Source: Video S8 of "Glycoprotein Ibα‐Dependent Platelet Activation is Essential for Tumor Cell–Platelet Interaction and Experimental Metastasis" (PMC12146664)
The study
The authors inject B16F10 mouse melanoma cells into the bloodstream of mice and ask what the platelet receptor GPIbα, its cytoplasmic tail and the kinase PKCα do in platelet activation, in contact between platelets and tumor cells, and in lung metastasis.

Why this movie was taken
It belongs to a set of spinning disk intravital recordings of live mouse lung after intravenous injection of B16F10 cells. If it is Video S8, it shows a wild-type mouse 6 h after injection, the control for PKCα-knockout mice; the file has no label, so genotype, treatment and time after injection are not certain (others in the set use GPIbα-tail-deleted or PKC-inhibitor-treated mice, or 5 min after injection). The legend of the related figure says liver, the video list says lung. Green is taken to be GFP-expressing B16F10 cells; red is the platelet (thrombus) signal. The faint purple-grey background is not explained. Single panel, 100 frames, about 3 s apart by the printed clock, for about 5 min. Scale bar 10 µm.

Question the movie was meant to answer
Where are platelets relative to the tumor cells in the living tissue, and does this change during the recording?

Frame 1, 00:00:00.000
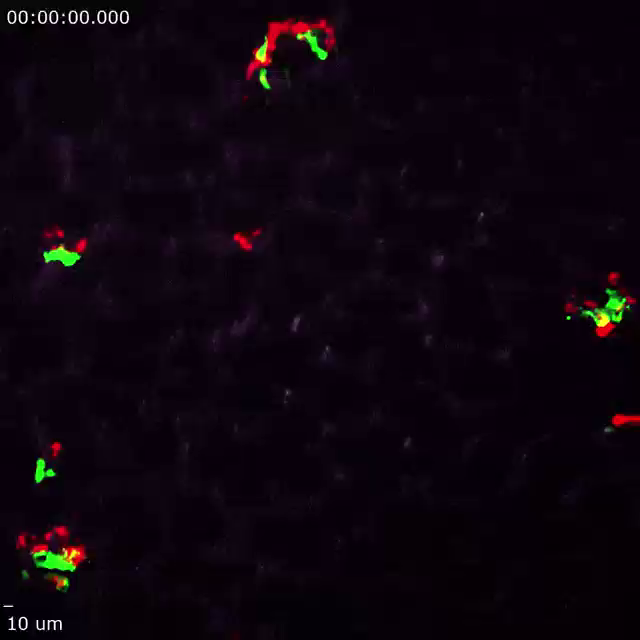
B16F10 melanoma cells injected into a vein are carried into a microvascular bed, most likely the alveolar capillaries of the lung, whose bore is narrower than the cells, so many lodge there. In other work, platelets gather on such arrested cells: adhesion through GPIbα and integrins, with kinases such as PKCα relaying activation inside the platelet, builds aggregates that can shield the tumor cell from shear and NK cells and help it persist. The recording asks whether platelets stay with the tumor cells, join them or leave over five minutes of flow.

At the start, the tumor cells are already arrested in a few scattered sites, and nearly every one has platelets beside it. The platelets form clumps against one side or around the edges of the GFP-positive cells rather than an even coat, as expected if vessel walls and flow limit access. Overlap is confined to small patches, which suggests close contact but cannot separate it from stacking in depth. In the uppermost group, platelets and elongated tumor material share an arc roughly 80 µm across, probably following vessels around an airspace. Fragmented GFP signal at other sites may be deformed cells or debris. One platelet clump between the groups has no visible tumor cell, so association is strong but not exclusive.

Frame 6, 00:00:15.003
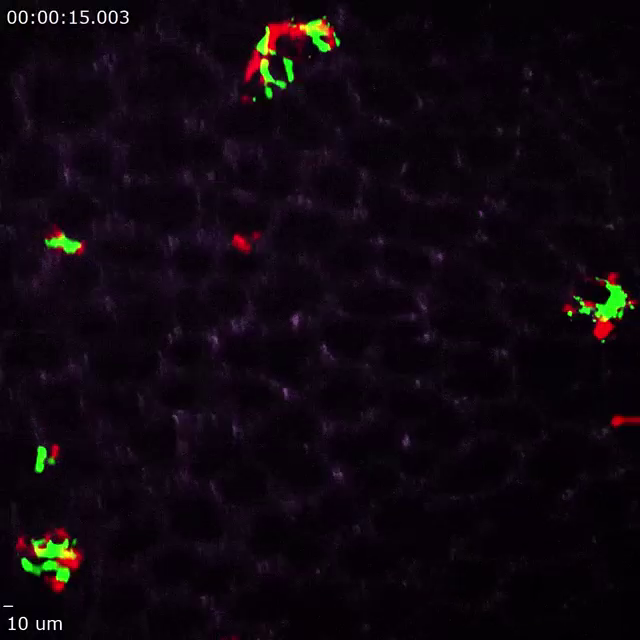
The platelet-tumor cell groups stay lodged, and no clump of either kind arrives or leaves in these 15 s. The lone platelet clump and the streak at the field's edge also hold their places against flow, as adherent aggregates would.

The GFP-positive cells along the left jump toward their platelets by roughly 10-15 µm, fall back and shift again within seconds. This is too fast and reversible for crawling or recruitment, and probably reflects breathing or heartbeat between separate exposures of the two signals. The one-sided platelet placement and overlap I described earlier are therefore less certain for these cells.

Extra tumor cell limbs in the upper arc and lowest group come and go before brightening, while a mesh around rounded dark spaces sharpens. The focal plane has probably shifted, exposing more of cells already squeezed through capillaries. Spaces of about 50 µm fit alveoli better than liver cell plates, favouring lung.

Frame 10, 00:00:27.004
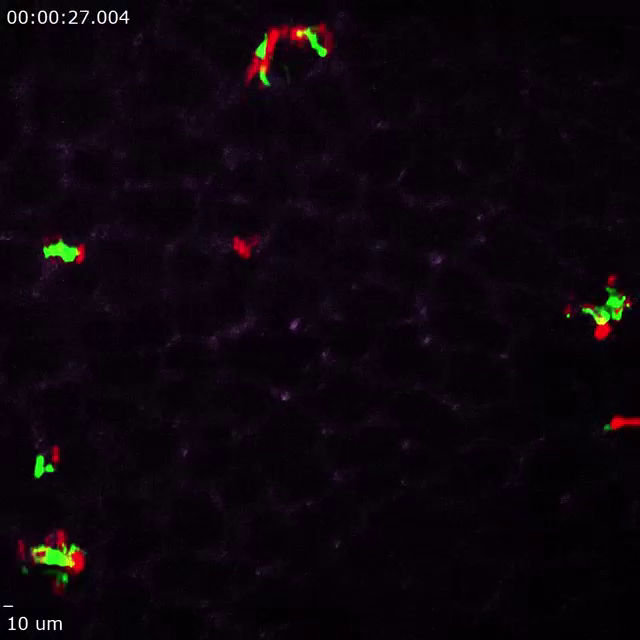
The tumor cells and their platelets remain lodged together, and no group breaks up or sheds visible material over these 12 s. In the left-hand cell, the GFP signal drops below its platelets, then sits above some of them 3 s later, before partly falling back. Platelets cannot plausibly change sides that fast, so this strengthens the case for tissue movement between the exposures of the two signals. For this cell, the side the platelets occupy cannot be read from a single frame.

The inner tumor limbs of the upper arc fade, return and then nearly vanish, while GFP thins in the right-hand group and the alveolar mesh dims. Breathing has probably carried these parts out of the optical section; retraction or lysis would be unlikely to reverse within seconds.

A small GFP spot becomes distinct at the tip of the platelet streak by the field's edge, where only a faint, pale signal showed at 0 and 6 s. A tumor process or fragment already there has probably come into the optical section; no arrival by flow was seen. The streak may therefore not be free of tumor material, whereas the lone central platelet clump still shows none.

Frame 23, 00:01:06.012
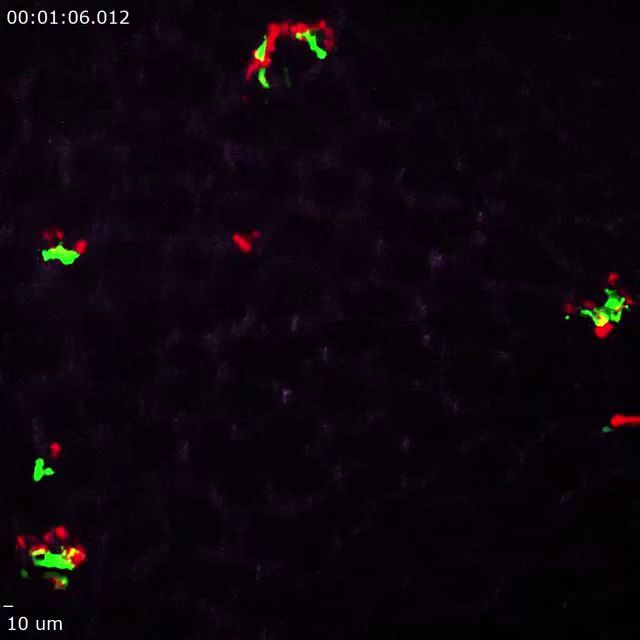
The platelets and tumor cells stay lodged together for another 39 s, with no lasting gain or loss of platelets at any site. Their apparent arrangement, however, keeps changing. The left-hand tumor cell sits above most of its platelets from 30 to 42 s, overlaps them at 45 s, and then alternates: above at 48, 54 and 60 s, below at 51 and 57 s, and below again at 66 s.

From 60 to 66 s the GFP-positive cells at the left move down by about 12 µm while their platelets move up by about 16 µm. The lone platelet clump also rises, by about 10 µm, despite having no visible tumor cell to pull it. Opposite motion shared by separate sites fits lung tissue caught in different breathing phases by the two exposures better than platelet migration.

Tumor material at the lower edge of the field shows whenever the left-hand cell is high and is gone when it is low, while the streak's GFP spot is clearest when the cell is low. Both probably move with the tissue, which makes arrival by flow less likely for that spot. From 48 s a tiny GFP spot without platelets also shows above the left-hand cell in its high position, perhaps a tumor fragment brought into the optical section.

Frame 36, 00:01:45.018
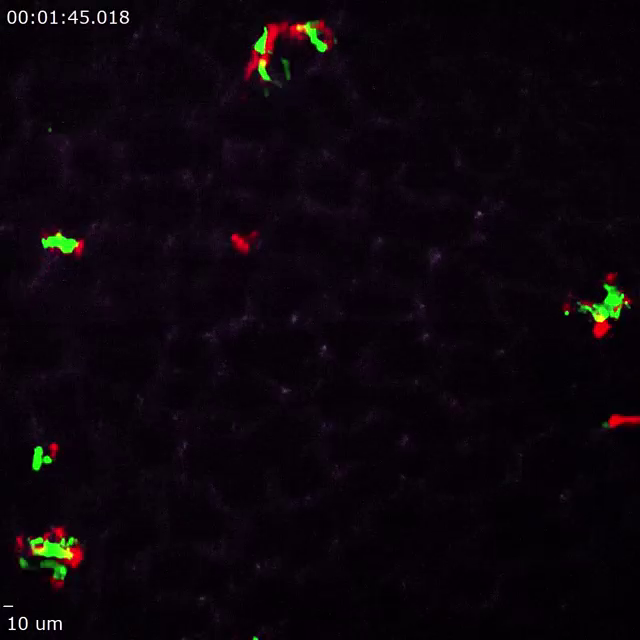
The platelets keep their attachments through another 39 s, and no site lastingly gains or loses platelets or tumor material. The left-hand tumor cell passes from below its platelets to above them by 69 s and mostly stays there until 87 s. It is below them at 93 s, almost exactly as at 66 s, above at 99 s, below at 102 s, and overlaps them at 105 s. Such returns point to a repeating tissue movement, probably breathing sampled at different phases. The same cell briefly looks about a third taller at 78 s, more likely blurred by motion than spreading.

The inner limbs of the upper arc and the tumor material at the lower edge are clear at 84 and 105 s but faint or absent at 93 s, so their visibility follows the same movement.

Because the shift runs mostly along one axis, some neighbor relations survive it. One platelet clump stays at the same end of the left-hand cell, and another stays at the base of the right-hand group. These placements are the most trustworthy so far, and suggest stable association, though they do not prove membrane contact.

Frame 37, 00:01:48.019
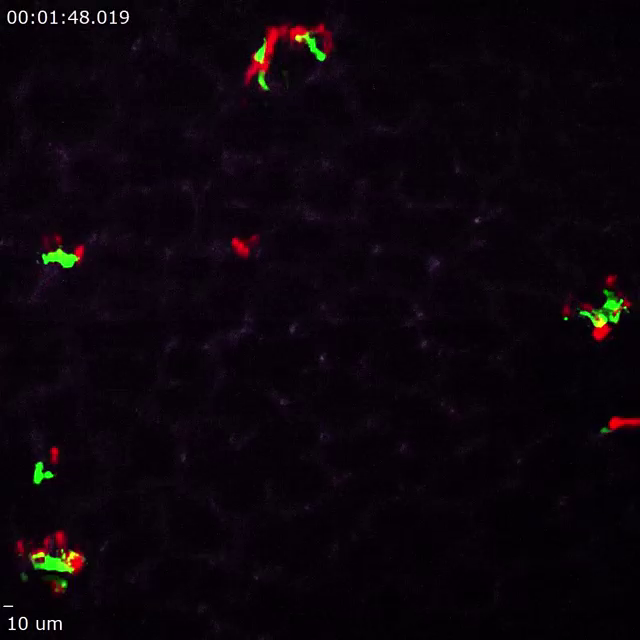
The tumor cells and platelets remain arrested together; over these 3 s the tissue carrying them moves, and no site clearly gains or loses material. The three GFP-positive sites along the left drop by about 11-15 µm while their platelets move the same way by only about 4-6 µm. That opens a gap of roughly 9 µm at the small lower-left cell and reduces the left-hand cell's overlap, but the shift is shared across sites, so neither is evidence of detachment. The left-hand cell keeps its outline at roughly 5 µm/s, far too fast for melanoma crawling.

The GFP shift is smaller in the right-hand group, about 7 µm, so the lung probably stretches or pivots with each breath rather than sliding as one block. The arc's inner limb and the lower-edge tumor material vanish together again, as at 93 s. Platelets at the end of the left-hand cell and the base of the right-hand group keep their places, supporting those as the most reliable associations.

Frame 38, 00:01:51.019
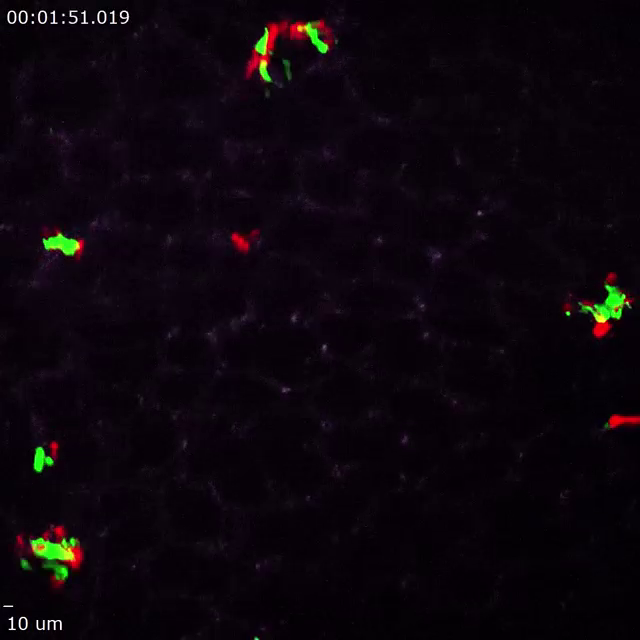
The tumor cells and platelets stay arrested together, and the tissue carrying them largely reverses its last movement within 3 s, as a breathing cycle would. The GFP-positive cells along the left rise by about 10-14 µm, while their platelets and the lone clump rise by only about 4-6 µm. The gap at the small lower-left cell closes to about 3 µm and the left-hand cell again overlaps the platelets at its end more. This supports reading that gap as displacement between exposures, not as detachment followed by renewed adhesion. The right-hand group again moves less, with platelets still at its base.

The arc's inner limb returns, a tip of tumor material reappears at the lower edge, and more GFP shows beneath the main body of the lowest group. Meanwhile the GFP spot on the platelet streak shrinks. It was also clear at 66 s, when the lower-edge material was gone, so both probably enter and leave view at opposite phases of the same movement. Neither change calls for growth, shedding or arrival by flow.

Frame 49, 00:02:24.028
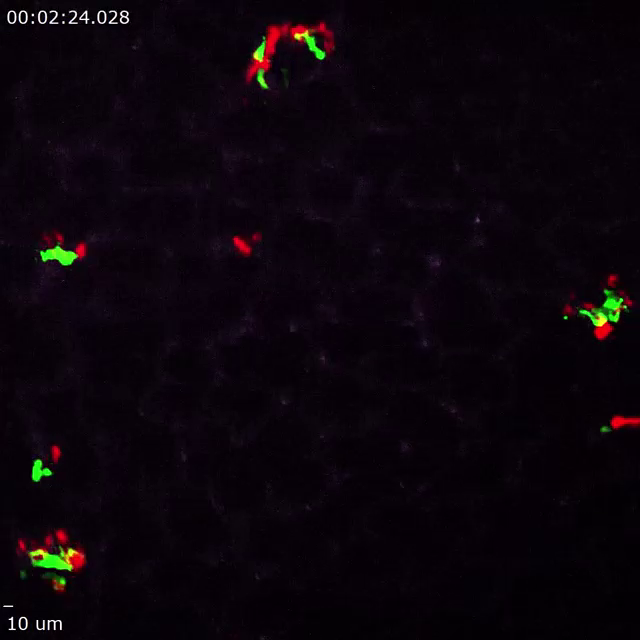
The platelets and tumor cells keep their arrest sites through another 33 s, with no lasting recruitment, loss or fragmentation. The left-hand tumor cell switches sides almost every 3 s at first: below most of its platelets at 117 and 123 s, above them at 120 and 126 s. From 123 to 126 s it rises about 11 µm while its platelets drop about 16 µm and the lone clump about 12 µm. Afterwards it is more often below, at 132, 138 and 144 s, but is smeared at 135 s and overlaps its platelets at 141 s, when both signals are near the top of their travel. Neither extreme arrangement lasts, so neither shows true platelet placement; each probably reflects the breathing phase at each exposure.

Through the switches, platelets stay at the same end of the left-hand cell, on the same flank of the small lower-left cell and at the base of the right-hand group, so these remain the best-supported associations.

The lower-edge tumor material appears at 120 and 126 s just as the streak's GFP spot fades; by 144 s this has reversed. This supports my view that both move through the optical section at opposite phases.

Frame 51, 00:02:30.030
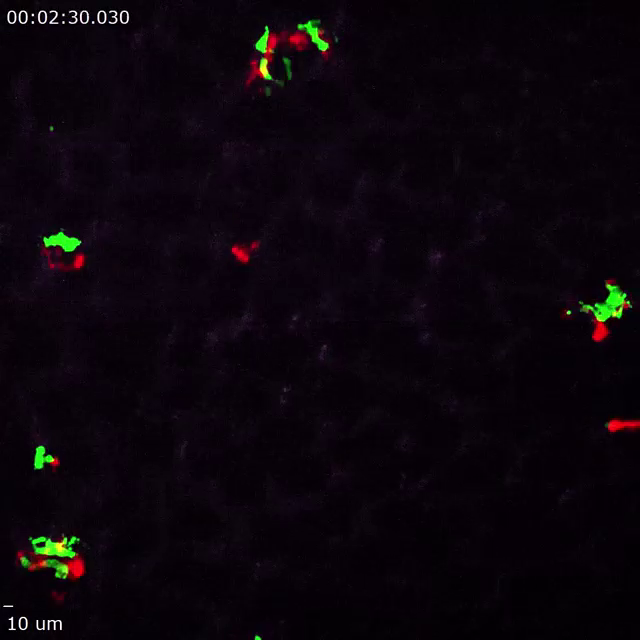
The tumor cells and platelets stay arrested together while the lung shifts through another probable breathing step. Almost nothing moves for the first 3 s. Then the left-hand GFP-positive cell rises about 15 µm while its platelets drop about 12 µm and the lone clump about 8 µm. This repeats the reversal at 126 s, and again the platelets keep to the same end of that cell, and to the base of the right-hand group, whose GFP rises only about 6 µm.

With the cell displaced, its platelets show by themselves as an open ring, roughly 40 by 25 µm: a bright clump at one end, small clumps along one long side and a thin strand along the other. That is close to the cell's own size, so the platelets probably encircle it partly rather than lie on one side.

At the small lower-left cell, platelets now meet the tip of its side lobe; opposite shifts of the two signals account for this, so it is not new adhesion. The platelet crown over the upper arc thins as inner tumor limbs brighten, the lower-edge tumor material returns and the streak's GFP spot almost vanishes, all consistent with a changed optical section rather than platelet loss. The tiny GFP spot above the left-hand cell, which has come and gone since 48 s, returns with them.

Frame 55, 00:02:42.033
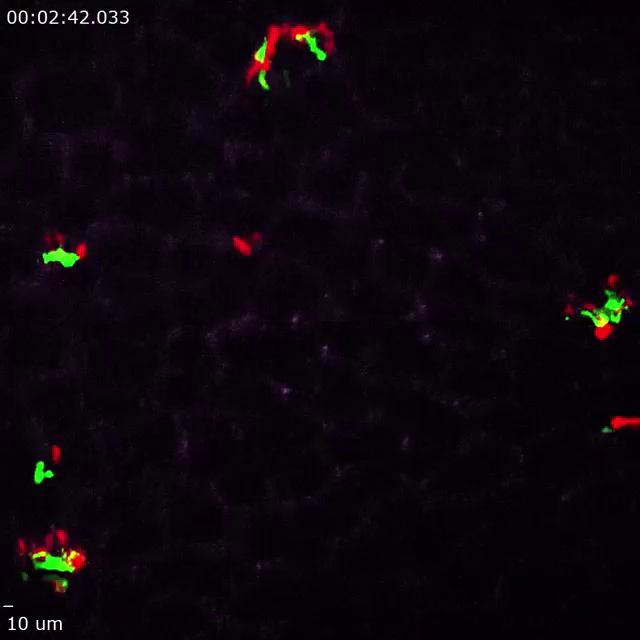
The tumor cells and platelets stay arrested together while the lung tissue probably runs through more than one breathing step. Midway, the left-hand tumor cell returns almost exactly to its starting position above its platelets, then crosses below them by 162 s. From start to end it drops about 16 µm while its platelets rise about 11 µm and the lone clump about 7 µm. At the two halfway moments, 153 and 159 s, the cell looks taller, then regains its outline, supporting motion blur rather than spreading.

The tiny GFP spot above that cell vanishes, reappears at 156 s, then vanishes again, together with the lower-edge tumor material. Both probably cross the optical section with the tissue, so arrival of the spot by flow now looks unlikely.

The platelet crown over the upper arc is restored, ruling against platelet loss. Platelets still keep the same end of the left-hand cell and the base of the right-hand group; the gap reopened at the small lower-left cell fits opposite displacement, not detachment.

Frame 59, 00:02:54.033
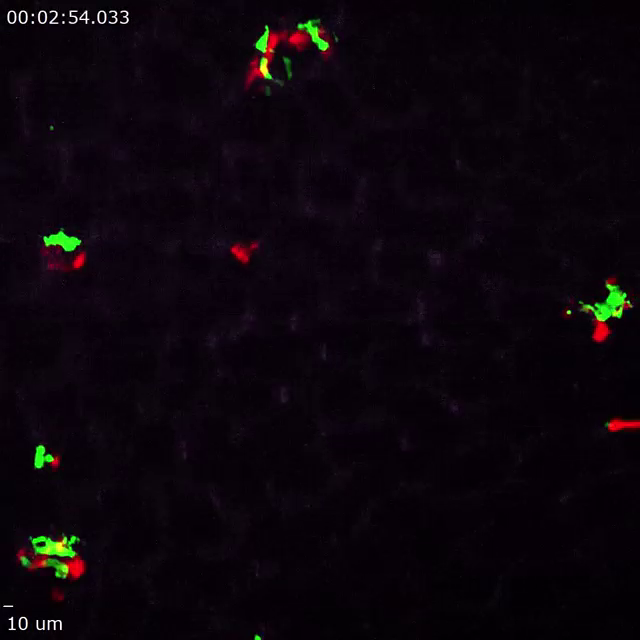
The tumor cells and platelets stay arrested together while the lung flips between the same two arrangements, most likely breathing phases, with no lasting recruitment or loss. The left-hand tumor cell, below its platelets at first, is above them at 165 s, below again at 168 s, then above at 171 and 174 s with its outline kept. Each upward step carries the cell about 15 µm up while its platelets drop about 12 µm and the lone clump about 7 µm. Repeating this within 3 s rules out platelet migration as the cause.

Several other sites switch in step. When the left-hand cell is high, platelets meet the side lobe of the small lower-left cell, the arc's platelet crown thins, inner tumor limbs brighten, the tiny GFP spot and lower-edge tumor material appear, and the streak's GFP spot shrinks. At 168 s all of this reverses. The small cell's gap is therefore no measure of adhesion, but its platelets keep the same flank, as do those at the left-hand cell's end and the right-hand group's base.

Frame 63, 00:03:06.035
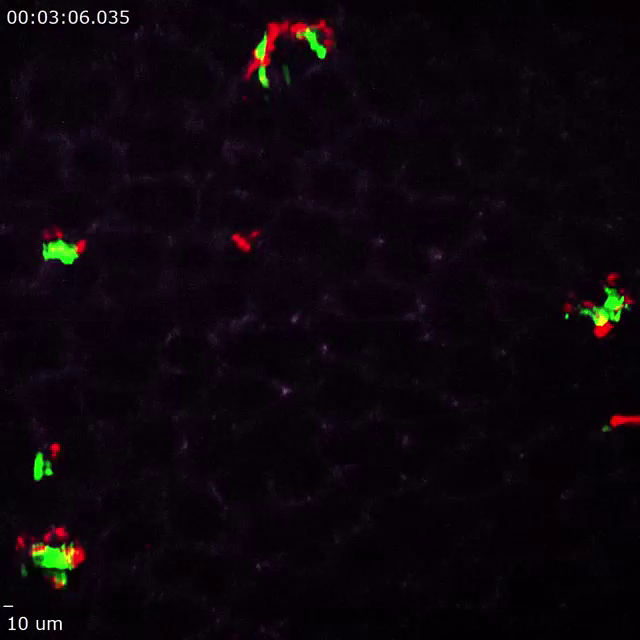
The tumor cells and platelets stay arrested together while the lung keeps switching between its two probable breathing arrangements, with no lasting recruitment, loss or break-up. The left-hand tumor cell drops below most of its platelets at 177 s, is back above them at 180 s, and ends among and below them at 186 s, with platelets at the same end throughout.

The 183 s moment is the most informative. The left-hand cell is smeared over both its high and low positions and the small lower-left cell is lengthened, yet their platelets and the lone clump have barely moved. The GFP exposure probably caught the tissue mid-movement and the platelet exposure did not, which supports motion between exposures over spreading or migration.

Overlap at the base of the right-hand group also increases at 177 and 186 s and shrinks between, so it cannot be read as changing adhesion. The platelets' place at that base persists, consistent with stable association.

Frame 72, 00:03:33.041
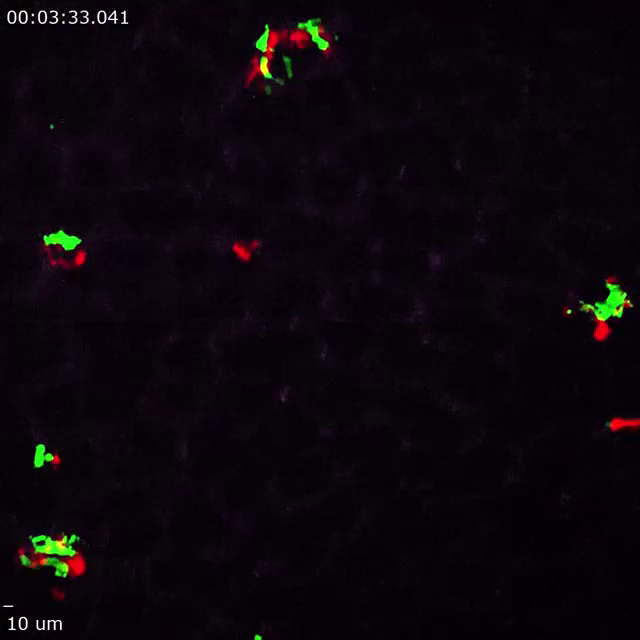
The tumor cells and platelets stay arrested together for another 27 s, with no lasting recruitment, loss or break-up, while the lung passes between its two probable breathing arrangements. The left-hand cell is above most of its platelets at 189 s, below them at 192 s, overlaps them at 195 s, and drops again through 198 to 201 s. It is above them at 204 s, overlaps them in a blurred state at 207 s, and is above again at 210 and 213 s. Overall it rises about 12 µm while its platelets fall about 12 µm and the lone clump about 10 µm.

At 204 s the cell is sharp and already high, but its platelets and the lone clump are smeared. This mirrors 183 s, when only GFP was smeared, and strengthens the case for separate exposures of moving tissue.

At 195 s the cell and its platelets are both near the top of their travel, with platelets along the cell's edge and end. The same picture appeared at 9, 45, 90, 105, 111 and 141 s whenever both signals were high. The true arrangement probably lies nearer this overlap than either extreme, because the breathing phases of the two exposures are then best matched. The small lower-left cell's renewed contact and the tiny GFP spot's return fit the same cycle.

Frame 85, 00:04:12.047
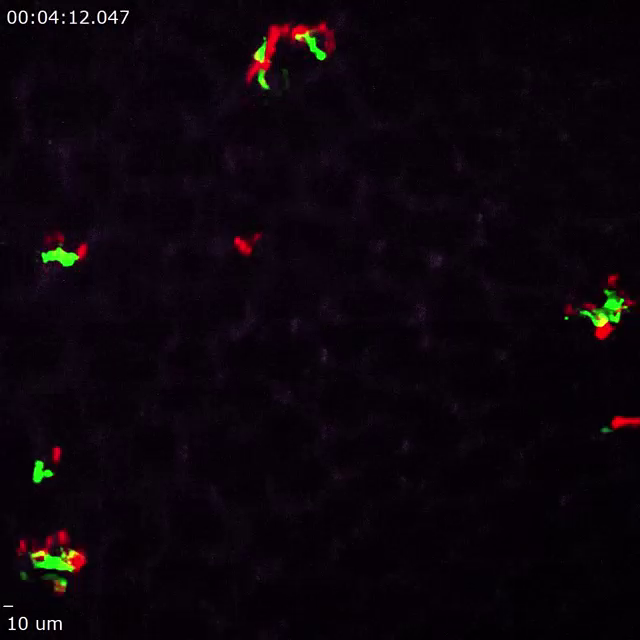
The tumor cells and platelets stay arrested together for another 39 s, with no lasting recruitment, loss or break-up, while the lung continues to alternate between its probable breathing arrangements. The left-hand cell is above most of its platelets at 219, 228, 240, 243 and 249 s, and below them at 222, 237 and 252 s. In the last step it drops about 16 µm while its platelets rise about 10 µm, and the small lower-left cell parts from its platelets in the same way.

Between these extremes the cell and platelets overlap at 225, 234 and 246 s, each time with both signals near the upper end of their travel and each time within a single frame. This overlap therefore probably comes from closely matched breathing phases rather than a change in adhesion. It repeats the 195 s view: small platelet clumps along one long side of the left-hand cell, a bright clump against its end, and platelets next to the small cell's side lobe. Its return after each excursion supports platelets lying partly around the cell, although stacking in depth remains possible.

By 252 s the thinning inner limb of the arc, the missing lower-edge tumor material and the returned GFP spot by the streak fit the same cycle.

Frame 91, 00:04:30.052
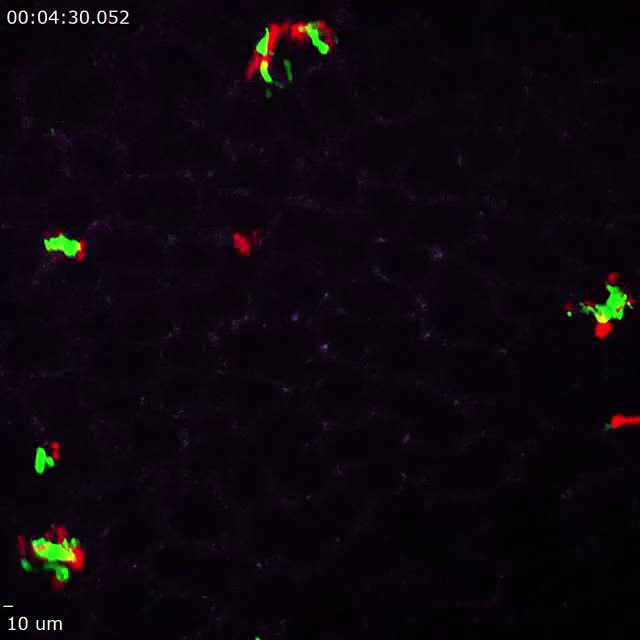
The tumor cells and platelets stay arrested together for another 18 s, with no lasting recruitment, loss or break-up, while the lung again alternates between its two probable breathing arrangements. The left-hand tumor cell sits above most of its platelets at 255 and 264 s and below them by 267 s, then overlaps them at 270 s. Platelets keep to the same end of the cell throughout. The small lower-left cell's side lobe meets its platelets at 255 and 264 s, parts from them at 267 s and nearly rejoins them by 270 s, too quickly reversible to be detachment and renewed adhesion.

At 261 s both signals are smeared, including the lone clump, so both exposures probably caught moving tissue and the overlap then is partly blur. The lone clump is also blurred at 270 s, so the final overlap cannot be read as closer contact.

The tiny GFP spot and lower-edge tumor material return at 255, 264 and 270 s, as expected if the tissue carries them through the optical section.

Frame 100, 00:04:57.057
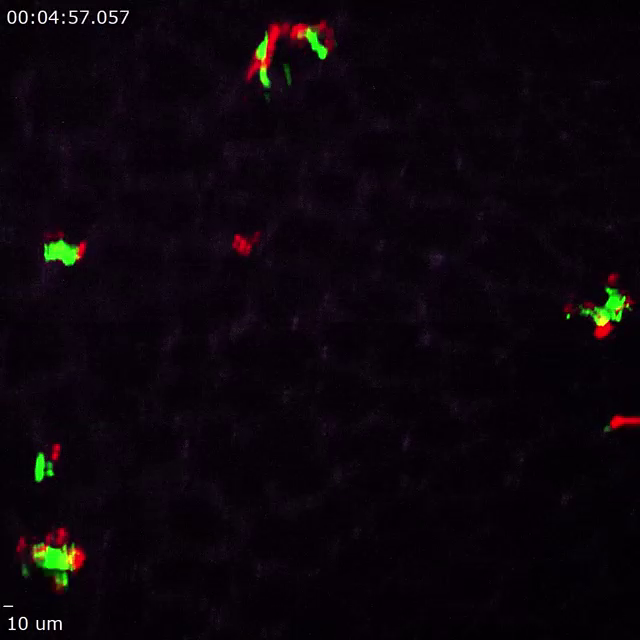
The tumor cells and platelets are still arrested together as the recording ends, with no lasting recruitment, loss or break-up, and the lung is probably still breathing beneath them. The left-hand cell is below most of its platelets at 276 and 282 s, above them at 279 s, overlaps them at 285 s, is slightly below at 288 s, and is above at 291 and 294 s, always with platelets at the same end. The small lower-left cell meets or nearly meets its platelets at 273, 279, 285, 291 and 294 s, the same moments at which the lower-edge tumor material returns, and parts from them between.

At 297 s the left-hand cell is stretched and the faint tissue background smeared along the same axis, while platelets stay fairly sharp. The final overlap is therefore partly motion blur, not spreading or closer contact.

Over five minutes, platelets stay beside nearly every tumor cell site, and the platelet area at each site differs by no more than about 10% between the first and last minute. This suggests stable adhesion, probably established before recording began, but cannot prove membrane contact or show what GPIbα or PKCα contributes.

